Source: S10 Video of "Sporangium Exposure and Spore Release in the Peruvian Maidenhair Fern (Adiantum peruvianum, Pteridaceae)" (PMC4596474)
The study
The authors use microscopy, time-lapse and high-speed filming to study how this fern exposes its sporangia (spore capsules) and liberates its spores. Sporangia sit on false indusia, flaps at the pinnule margin. Each has a thin stalk and a ring of cells, the annulus. As it dries, the capsule splits into an apical cup (farther from the stalk) and a basal cup (at the stalk).

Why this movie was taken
It is one of the high-speed recordings used to follow sporangium motion and track individual spores. Transmitted-light view, no stain or fluorescence: plant parts are dark on a grey background. Single panel, tall and narrow, 80 frames at 20,000 fps (50 µs per frame, about 4 ms in all). The text says the sporangium is still attached to the false indusium; the caption says it was gripped with tweezers. No scale bar or clock; sporangia average about 310 µm long, spores about 50 µm across. Room air, 22-25 °C, 50-60% humidity.

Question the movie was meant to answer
How do the annulus, cups, stalk and spores move, how fast, and in which directions?

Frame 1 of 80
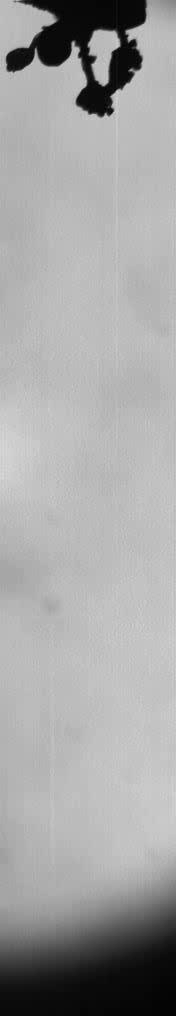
This fern sporangium works as a water-driven catapult, and it appears to be loaded. It hangs among other rounded and stalked bodies, probably neighbouring sporangia, from a dark mass that is probably the false indusium. In ferns generally, annulus cells have thick inner and radial walls but a thin outer wall. As water evaporates, the shrinking cell contents pull the outer wall inward, so the annulus straightens and then bends backward. This tears the capsule open and draws the apical cup, with most of the spores, away from the basal cup. The water is then under strong tension and the walls store elastic energy, until cavitation bubbles form and the annulus snaps back.

Here the capsule is already open: two slender, knobbly arms enclose a clear gap and meet in a lumpy mass at the free end. The bumps are of a size plausible for spores, so I read that mass as a spore-laden cup and one arm as part of the bent annulus, though the silhouette cannot settle which arm is which. No spores are clearly in flight in the air beyond it, so discharge has probably not begun. At 50 µs per frame, the recording should test how fast the annulus recoils, how cups and stalk respond, and where the spores go.

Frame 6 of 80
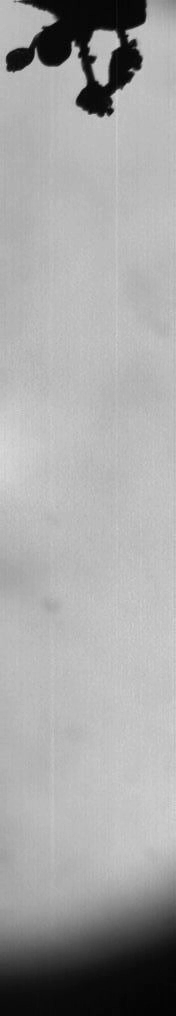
The sporangium holds its open posture through these 250 µs: both knobbly arms, the gap between them and the lumpy mass at the free end keep their shape and position, and no spore leaves. That stillness fits a loaded annulus. Evaporation probably continues, but drying bends a fern annulus over seconds or longer, so a quarter of a millisecond is far too short to show further opening. If the annulus water is under tension as I suppose, cohesion within it and adhesion to the walls are still holding, and no cavitation large enough to release the arms has occurred.

Stillness alone cannot prove this, since a spent sporangium would look equally quiet; only a sudden recoil would settle it. The stalk and neighbouring bodies are also steady, so any later movement can be measured against a resting baseline.

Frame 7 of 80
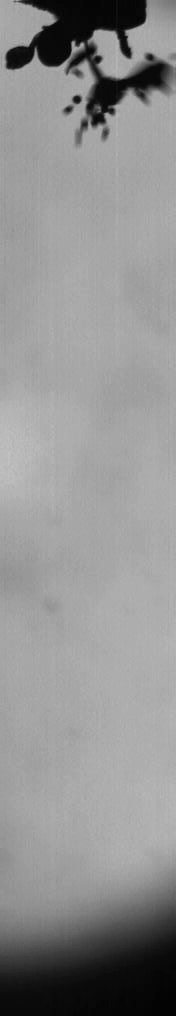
The sporangium fires within a single 50 µs step, confirming that it was loaded. The arms that enclosed the gap have sprung into a new shape: a slanting arm now runs to a dark central body, and a motion-blurred part swings out to one side, beyond a short, sharp stub at the false indusium. The likely trigger is cavitation in the tensioned annulus cells: vapour bubbles free the outer walls, and the stored elastic energy drives the annulus back. The bubbles are not visible here.

Spores are already separating from the lumpy mass, which supports reading it as a spore-laden cup. Some fly outward, away from the false indusium, and others sideways, while a clump remains. Using a spore as a 50 µm ruler, the leading one is about 120 µm beyond the mass's former edge, smeared out to about 175 µm, implying several metres per second. A dark, curved piece has also been thrown off beside the slanting arm. The neighbouring bodies barely move, so the motion comes from this sporangium. Which moving part is which cup remains unclear.

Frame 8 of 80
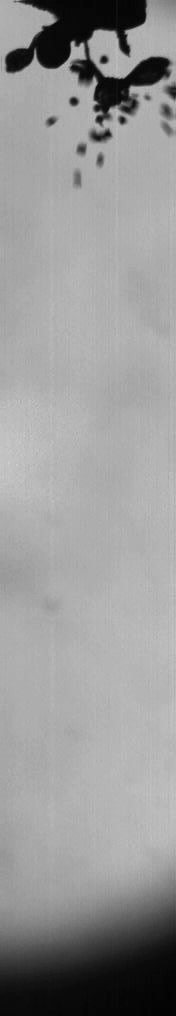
Most of the fast recoil now seems spent, at most about 100 µs after the last resting frame, while the spores coast on. The part that was a blur on its sideways swing is now a sharper, elongated lobe joined by a narrow neck to the central body, so it has slowed sharply, probably as the stored elastic energy ran out. In other ferns, a fast recoil is followed by slower relaxation as water moves through the annulus walls; this interval is too short to show that.

The slender slanting arm is probably the stalk, still tethering the capsule to the false indusium.

The spores leave at different speeds: the leader covers about 250 µm in this step (roughly 5 m/s), two followers about 3 m/s, and a crescent of probably several spores peels off at about 2 m/s. Spores beside the lobe, plus one between the sporangium and false indusium, show that discharge is not a single aimed jet. Some spores probably still cling to the central body.

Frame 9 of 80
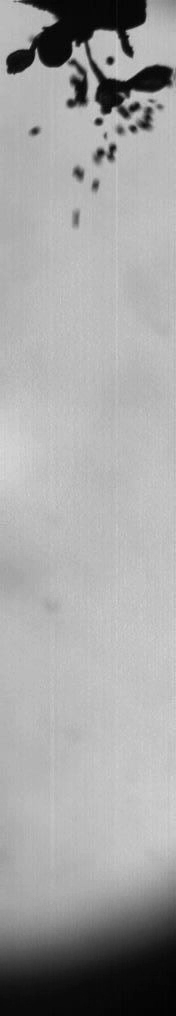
The sporangium's catapult stroke is over, and its spore load is fanning out and breaking up in free flight. The crescent has separated into about four spores in two pairs at roughly 2.5 m/s, so it was indeed a spore cluster. The leader advances about 230 µm (near 5 m/s) and two followers about 145 µm (near 3 m/s), almost unchanged. At this size, air drag should act over milliseconds, so spores keep their launch speeds and the gaps between them widen.

More spores spread sideways below the lobe, and one flies to the opposite side at about 2 m/s, while one beside the central body barely moves. This spread fits release at different points along the swing, with collisions or adhesion between spores probably adding scatter.

The lobe tilts slightly outward on a steady central body, perhaps residual swing or elastic rebound, with the slanting arm, probably the stalk, still holding the capsule. The central body looks less lumpy, suggesting that it has shed clinging spores.

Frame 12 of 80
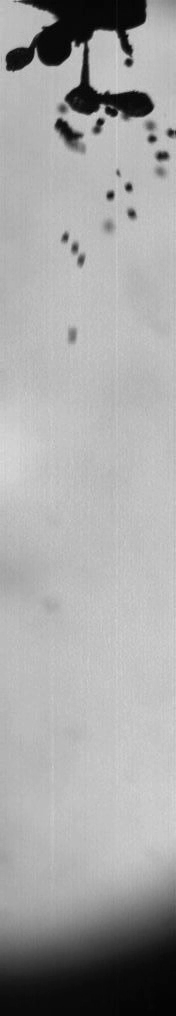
The stalk is now acting as a spring: having been bent by the shot, it swings the spent capsule back and straightens, and the central body travels about 150 µm sideways in 150 µs (roughly 1 m/s). The central body turns by about 35° as it swings, while the lobe, outward-tilted in the last note, levels out by only about 25°, so the lobe lags and the neck between them flexes. This confirms the tether as the stalk, making the central body probably the basal cup and the lobe the apical cup, joined at the neck by the recurved annulus. A few slow spores hardly move as the capsule slides past, so the rebound probably peels off clinging spores by inertia.

A knobbly clump beside the stalk tumbles free and outward, perhaps stuck-together spores or torn capsule wall.

The leading spore slows only slightly, to about 4.5 m/s, consistent with gradual air drag. One of the two "followers" was in fact a pair, now separated, at about 2.5 m/s. Other spores blur out of focus, so the spray also spreads in depth.

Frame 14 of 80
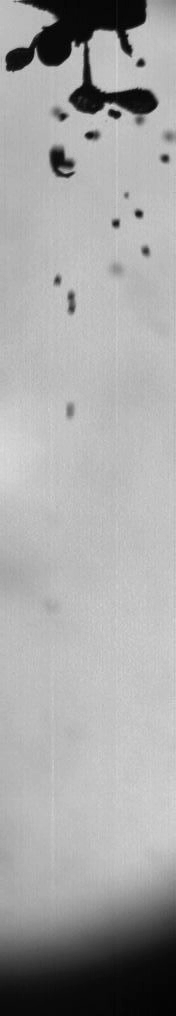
The stalk overshoots and reverses, as a lightly damped spring would. The spent capsule reaches the end of its rebound, then moves about 30–40 µm the other way in the last 50 µs (roughly 0.7 m/s), with basal cup, neck and lobe travelling together. It is therefore probably the stalk's elasticity, rather than renewed annulus motion, driving this phase.

The reversal appears to shake off more cargo: a point projecting from the basal cup becomes a separate particle, probably a spore, that continues sideways while the cup turns back. A pair below the neck barely drifts, so some spores leave the capsule with very little speed.

The tumbling clump now shows a thin, curved strip beside a thicker part. This favours torn capsule wall, perhaps carrying spores, over a pure spore cluster. It flies outward at about 1.5 m/s.

The leader still covers about 225 µm per frame (4.5 m/s) and the trailing trio flies at 2.5–3 m/s, so drag has slowed them little. Several sideways spores are leaving the field.

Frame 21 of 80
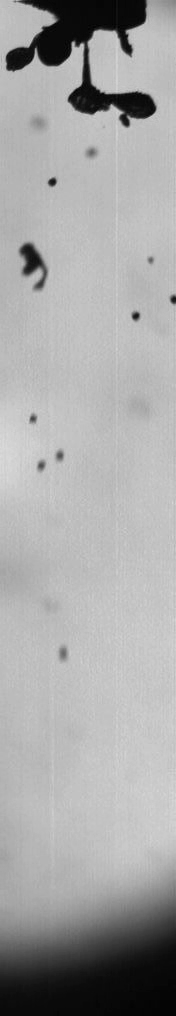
The spent capsule keeps ringing on its elastic stalk: it swings about 105 µm away from its frame-14 position in roughly 150 µs, turns, and comes back to nearly the same place by frame 21, slowing again. That implies a period of very roughly 0.4–0.5 ms. The lobe tilts toward the false indusium on the outward swing and away on the return, following the stalk's lean, so the cups mostly swing together. Beneath that swing, however, the lobe has turned about 5° toward the basal cup since frame 14. There is no second fast stroke, but this could be the start of slow annulus relaxation, although flexing of the neck contributes at these large swings.

A two-lobed particle, perhaps two adhering spores, turns slowly near the neck at only about 0.2 m/s. The returning lobe now appears to touch it, though overlap in depth could look the same; such contact could hinder its escape.

The tumbling fragment reveals its curved strip again, supporting torn capsule wall, and covers nearly 2 m/s on average. Drag has slowed the leading spore to about 4 m/s, while the trio, its close pair now clearly parted, travels at 2.4–2.7 m/s.

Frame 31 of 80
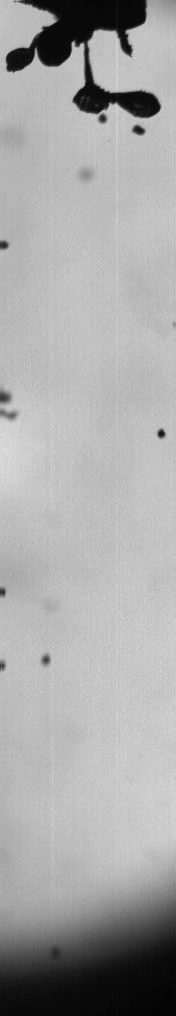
The stalk's ringing continues to fade while one more slow spore comes into view beneath the spent capsule. The capsule swings out about 85 µm by frame 26, then returns, ending short of its frame-21 position, so the oscillation is decaying with a period near 0.42 ms. The lobe also turns about 4° further toward the basal cup, which favours slow closing by the annulus on top of the swing.

The spore is a faint lump at the basal cup's lip by frame 22, an obvious bump by frame 24 and clear of the cup by about frame 30. It drifts steadily outward at 0.1–0.15 m/s and hardly moves sideways, whichever way the cup swings past it. It was therefore probably already loose when it became visible. An earlier reversal of the cup may have left it behind by inertia, but its detachment is not seen.

The two-lobed particle was not trapped by the lobe: a clear gap opens and it drifts off at about 0.2 m/s. Its briefly triangular outline would suit the tetrahedral spores typical of *Adiantum*, probably two stuck together.

Drag now shows clearly: the leader slows from about 4.0 to 3.4 m/s. The tumbling fragment is leaving sideways, its curved strip reappearing repeatedly, consistent with torn wall.

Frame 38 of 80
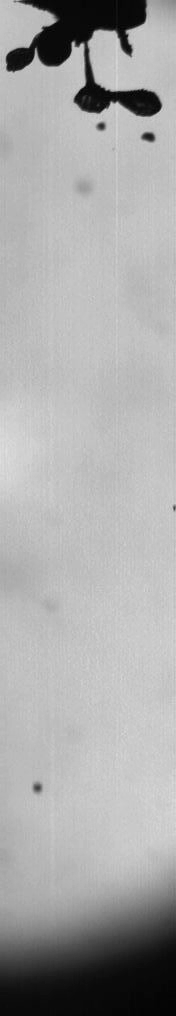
The spent capsule's ringing is dying away, and no further spore comes loose. It makes one small swing and returns close to where it was, covering about 45 µm against roughly 85 µm before, while the period stays near 0.4 ms. A roughly constant period with shrinking amplitude is what a damped elastic stalk should give, with the energy probably lost to air drag and friction within the stalk. There is no new fast recoil of the annulus; the lobe closes toward the basal cup by only about 1° more, little beyond the measurement limit.

No new spore detaches, perhaps because these gentler accelerations cannot overcome adhesion. The spore that emerged beneath the basal cup drifts off at about 0.13 m/s and turns, showing a triangular face, which supports the tetrahedral shape better than the two-lobed pair did. That pair stays joined, at about 0.2 m/s.

The leader is lost in the dark border, so its fate is unknown. The trio's remaining spore slows from about 2.3 to 2.1 m/s, implying drag acts over roughly 5 ms, as expected for a 50 µm spore.

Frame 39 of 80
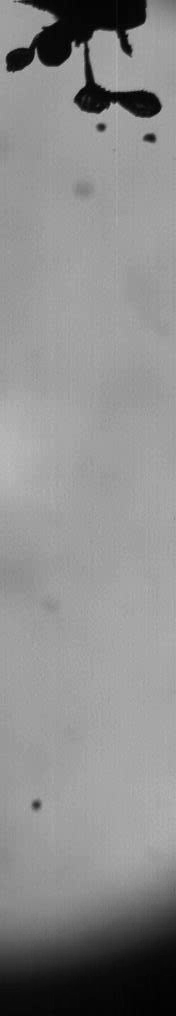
The spent capsule is momentarily almost still sideways: the basal cup keeps its place on the stalk over this single 50 µs step, while the lobe settles about 6 µm farther from the false indusium, close to the measurement limit. With a ringing period near 0.4 ms and the last swing just ended, this fits a turning point of the damped stalk, where speed passes through zero, though one step cannot distinguish that from full rest. The annulus makes no fast movement, and no spore detaches.

The trio's remaining spore coasts about 105 µm farther outward, still near 2.1 m/s and almost straight. That steadiness is expected: if drag acts over roughly 5 ms, a spore should lose only about 1% of its speed per frame, too little to measure here. Gravity would add under 1 mm/s. Its flight is therefore still governed by the launch and drag, while the two-lobed pair and the slow spore beneath the basal cup barely move near the capsule. The overall dimming is an illumination change.

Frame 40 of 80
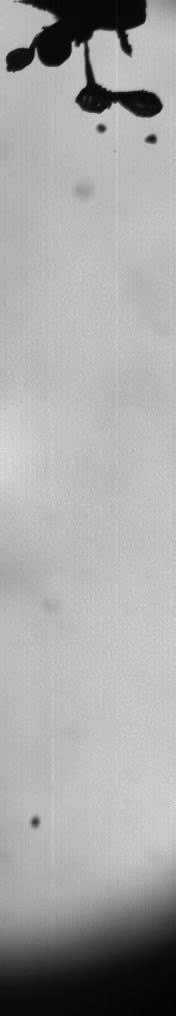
The spent capsule has probably just passed its turning point and is starting another, weaker swing on the stalk. The basal cup, neck and lobe shift together by about 5–10 µm toward the lobe's side (roughly 0.1–0.2 m/s), while the false indusium and neighbouring sporangia stay put. A shift this small is close to the measurement limit, but it would favour the turning point over full rest in the last note. The cups turn together within error, so the stalk's elasticity remains the likely driver, and no spore detaches.

The trio's remaining spore coasts about 105 µm farther outward, near 2.1 m/s, within error of its previous speed and still almost straight. Its outline lengthens slightly along its path. This could be a tetrahedral spore turning to show another face, though motion blur could contribute. The slow spore beneath the basal cup and the two-lobed pair barely move, leaving them close to the parent.

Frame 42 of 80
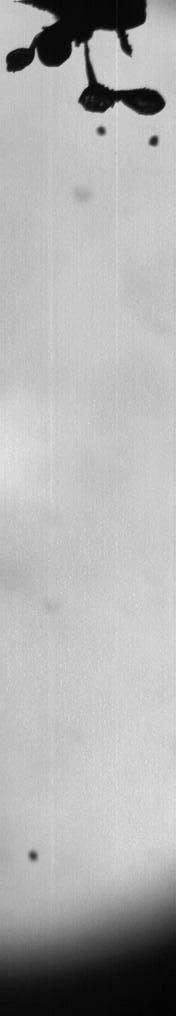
The spent capsule is swinging again on its elastic stalk, which confirms the turning point inferred at frames 39–40. It moves steadily toward the lobe's side, about 15 µm in 100 µs (roughly 0.15 m/s), and the lobe tips about 10–15 µm toward the false indusium while the basal cup rises less. This is the same coupling of lean and tilt as in the larger swings, so the stalk accounts for it without a new annulus stroke. No further spore detaches.

The slow spore beneath the basal cup drifts almost straight outward at about 0.13 m/s. The two-lobed pair shows a compact, three-cornered outline, only slightly larger than its neighbour, and one corner turns progressively through some tens of degrees. It was clearly elongated a few frames earlier, so it is probably two joined spores turning nearly end-on. Such spin probably dates from its release, since it is well clear of the cups.

The trio's remaining spore still travels outward at about 2 m/s.

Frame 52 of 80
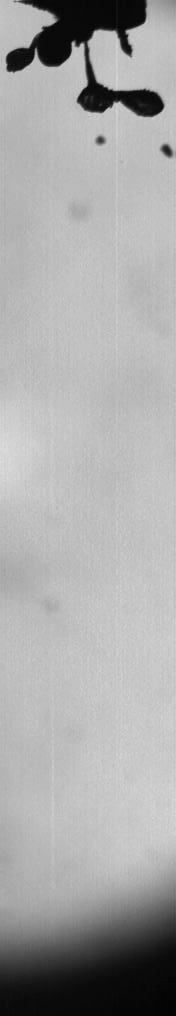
The stalk's ringing has almost died out, and the spent capsule has become a nearly passive body on its tether. It swings back about 15 µm from the lobe's side by frame 47, then recovers roughly 10 µm by frame 52. The lobe tips away from the false indusium on the backswing, as before. The turn-to-turn time of about 0.2 ms still fits a period near 0.4 ms, so the stalk's stiffness appears unchanged while damping removes its energy. As the swings shrink, a second motion stands out: the lobe turns about 2° further toward the basal cup and does not turn back, as slow annulus relaxation would produce. No spore detaches.

The slower particle turns side-on and is again about 1.5 times longer than wide and than its neighbour, as two adhering spores should be. The pair drifts at just under 0.2 m/s without separating. The slow spore beneath the basal cup turns and drifts outward at about 0.12 m/s.

The trio's remaining spore slows from about 2.0 to roughly 1.8–1.9 m/s, consistent with air drag, before disappearing into the dark border.

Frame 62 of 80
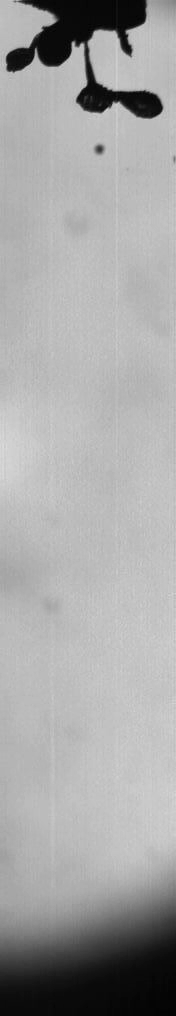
The spent capsule is now almost at rest on its stalk, so nearly all the launch energy that stayed in the plant has been dissipated. Over these 500 µs, more than one ringing period, the basal cup sways by only about 5 µm. The lobe nevertheless tips about 9 µm away from the false indusium, turning almost 2° further toward the basal cup without swinging back. A turn that continues while the stalk is quiet favours slow annulus relaxation over a last swing. No spore detaches.

What remains is slow scatter. The slow spore beneath the basal cup drifts outward at about 0.11 m/s. The adhering pair moves diagonally out of view at nearly 0.2 m/s, still joined when last seen whole. A blurred particle farther out, probably a spore at another depth, drifts at about 0.17 m/s, whereas another faint smudge stays fixed and is probably background.

If drag acts over about 5 ms, a 0.1 m/s spore would coast only about 0.5 mm, against perhaps 1–2 cm for the fastest. Spores freed this slowly therefore depend on settling and air currents for dispersal.

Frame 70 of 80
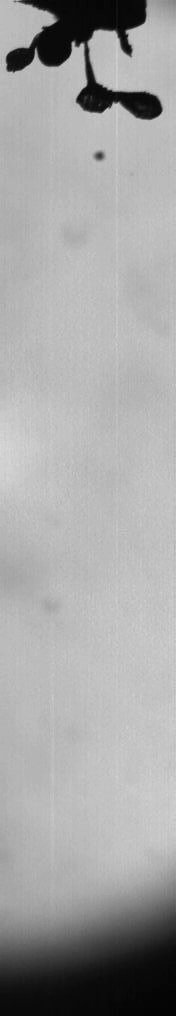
The spent sporangium is nearly static, but its lobe, probably the apical cup, is creeping. It turns about 1.5° further toward the basal cup, tipping about 7 µm away from the false indusium, while the basal cup and stalk sway by only a few micrometres and return. The turn continues one way for a full ringing period, which favours the slow annulus relaxation raised in the last note over another swing. In other ferns, that phase reflects water moving through the annulus walls and takes far longer than this 400 µs.

No spore detaches. The slow spore beneath the basal cup moves straight outward at roughly 0.10 m/s, slowing as drag continues, and its outline changes slightly as it turns. The blurred, probably deeper spore drifts at about 0.16 m/s.

A faint speck, too small for a spore and perhaps a wall fragment, moves diagonally at about 0.09 m/s and slows only gradually. In still air, drag should stop something so small within a fraction of a millisecond, so it is probably being carried by moving air, which may also carry the slow spores.

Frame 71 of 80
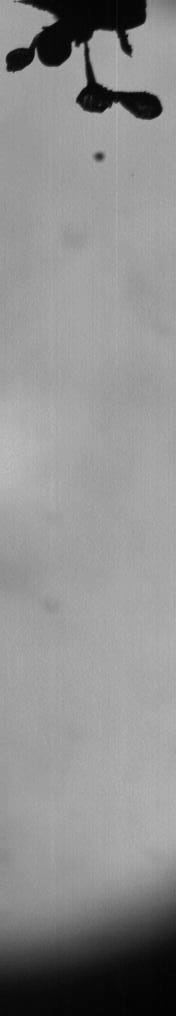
The spent sporangium does not visibly change in this 50 µs step: the basal cup, neck and lobe hold their positions on the stalk, and no spore detaches. This fits a capsule whose ringing has nearly died out, but it cannot test the creep of the lobe. At the rate seen over the last interval (about 7 µm in 400 µs), the lobe would tip by only about 1 µm here, below what a single step resolves. The case for slow annulus relaxation therefore rests on the longer intervals.

The slow spore stays just beyond the basal cup, shifting outward by only a few micrometres at most, as expected at roughly 0.1 m/s. The blurred, probably deeper spore likewise shows no clear displacement. The whole field dims together, including empty air, so this is an illumination change rather than any response of the plant.

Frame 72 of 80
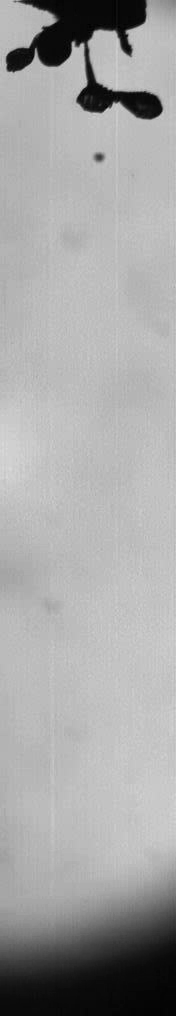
The spent sporangium again shows no measurable movement: the basal cup, neck and lobe stay in place on the stalk, and no spore detaches. With the ringing almost gone, nothing visible is left to shake loose any spores still held in the cups. A single 50 µs step is also too short to show water moving within the annulus walls, so this stillness neither supports nor rules out the slow relaxation inferred over longer intervals.

The slow spore lies at most about 5 µm farther out from the basal cup. That is near the measurement limit but compatible with its earlier drift of roughly 0.1 m/s, so drag or gentle air movement probably governs it now. The blurred, probably deeper spore shows no clear displacement. The whole field, including empty air, brightens again. The same brief dimming has come every 32 frames (7, 39 and 71), so it belongs to the lighting or recording and is not a plant response.

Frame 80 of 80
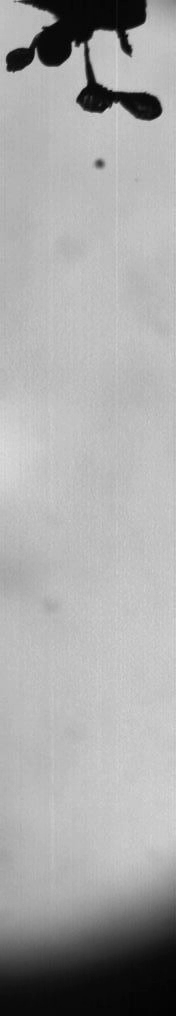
The spent sporangium still lies wide open at the end of the recording, but the lobe, probably the apical cup, continues to close slowly. It turns about 1.5° further toward the basal cup over 500 µs, tipping roughly 5 µm farther from the false indusium, while the basal cup and stalk only sway by a few micrometres. Comparing like phases of the swing, the lobe has been turning this way since about frame 17, by some 14° in all, through seven ringing periods. A swing would have reversed, so this strongly favours slow annulus relaxation, in which water seeping through the walls would gradually draw the cups together. In companion recordings of this species the closing likewise follows the shot and goes on for hundreds of milliseconds, far longer than this movie.

No spore detaches. The slow spore drifts outward at just under 0.1 m/s, and the blurred, probably deeper spore at roughly 0.14 m/s. The tiny speck keeps a diagonal 0.09 m/s, barely slowing, so moving air probably carries it and may help carry these spores. The fast shot thus threw the leading spores away at metres per second, while slow ones remain near the parent.

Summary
The fern sporangium works as a single-use catapult driven by water loss. In ferns generally, drying pulls the annulus backward, storing elastic energy until cavitation releases it [PMC4959704]. This capsule starts open and stays still through 0.25 ms (frames 1–6), then fires within one 50 µs step (frame 7, 0.30 ms). The fast stroke is over by 0.40 ms, throwing spores outward and sideways at up to about 5 m/s.

The stalk then carries the recoil as a damped spring. It swings the joined cups with a period of about 0.42 ms, and the swings shrink from about 110 to 10 µm by frame 52 (2.55 ms), with only a few micrometres of sway left after that. Beneath this ringing, the apical cup turns slowly toward the basal cup, by about 14° between frames 17 and 75. The capsule is still open at frame 80 (3.95 ms), with one slow spore drifting close by.

In hindsight, one starting arm was probably the stalk, the lumpy end the basal cup, and the other arm the folded-back apical cup with the annulus. A companion recording of a cleaner sporangium shows the same layout.

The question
The movie answers it partly. Spore motion is clearest: fast spores fly at about 2–5 m/s, mainly outward with some sideways (frames 7–12), and slow ones drift at 0.1–0.2 m/s (frames 31–80). The stalk bends, rebounds at about 1 m/s and rings (frames 12–52). The cups mostly swing together, but the neck flexes by about 10° in the first rebound.

The annulus moves in two steps. The fast stroke takes 50–100 µs (frames 6–8) and probably swings the apical cup outward from beside the false indusium, but its path and peak speed are unresolved. The slow step closes the cups by a few degrees per millisecond and is unfinished at the end. Cavitation is not visible. Speeds use a spore as ruler (about 10% error) and ignore depth, so they are approximate, and mounting may alter the stalk's motion.

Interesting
First, slow annulus relaxation seems to begin almost at once, while the stalk is still ringing. The cup angle grows from one swing to the next, where a swing would reverse. I am fairly sure of the turn, less sure of its cause: water moving through the annulus walls is the likely one. Longer recordings at several humidities would test it.

Second, stalk ringing may free a few spores, but the evidence is limited. One particle leaves the basal cup as the stalk reverses (frames 13–14). Another spore, seen emerging at frames 22–30, already drifts independently of the cup, so its release was not caught. I am unsure. Clamping the stalk at its top and counting spores left in the cups would test it.

Third, some cargo leaves stuck together: a two-spore pair stays joined (frames 14–56), and a tumbling fragment with a curved strip may be torn capsule wall carrying spores (frames 7–32). Clumps could land gametophytes close together, aiding mating, or simply limit spread. I am fairly sure of the pair, less so of the wall. Collecting discharged material for electron microscopy would identify both.

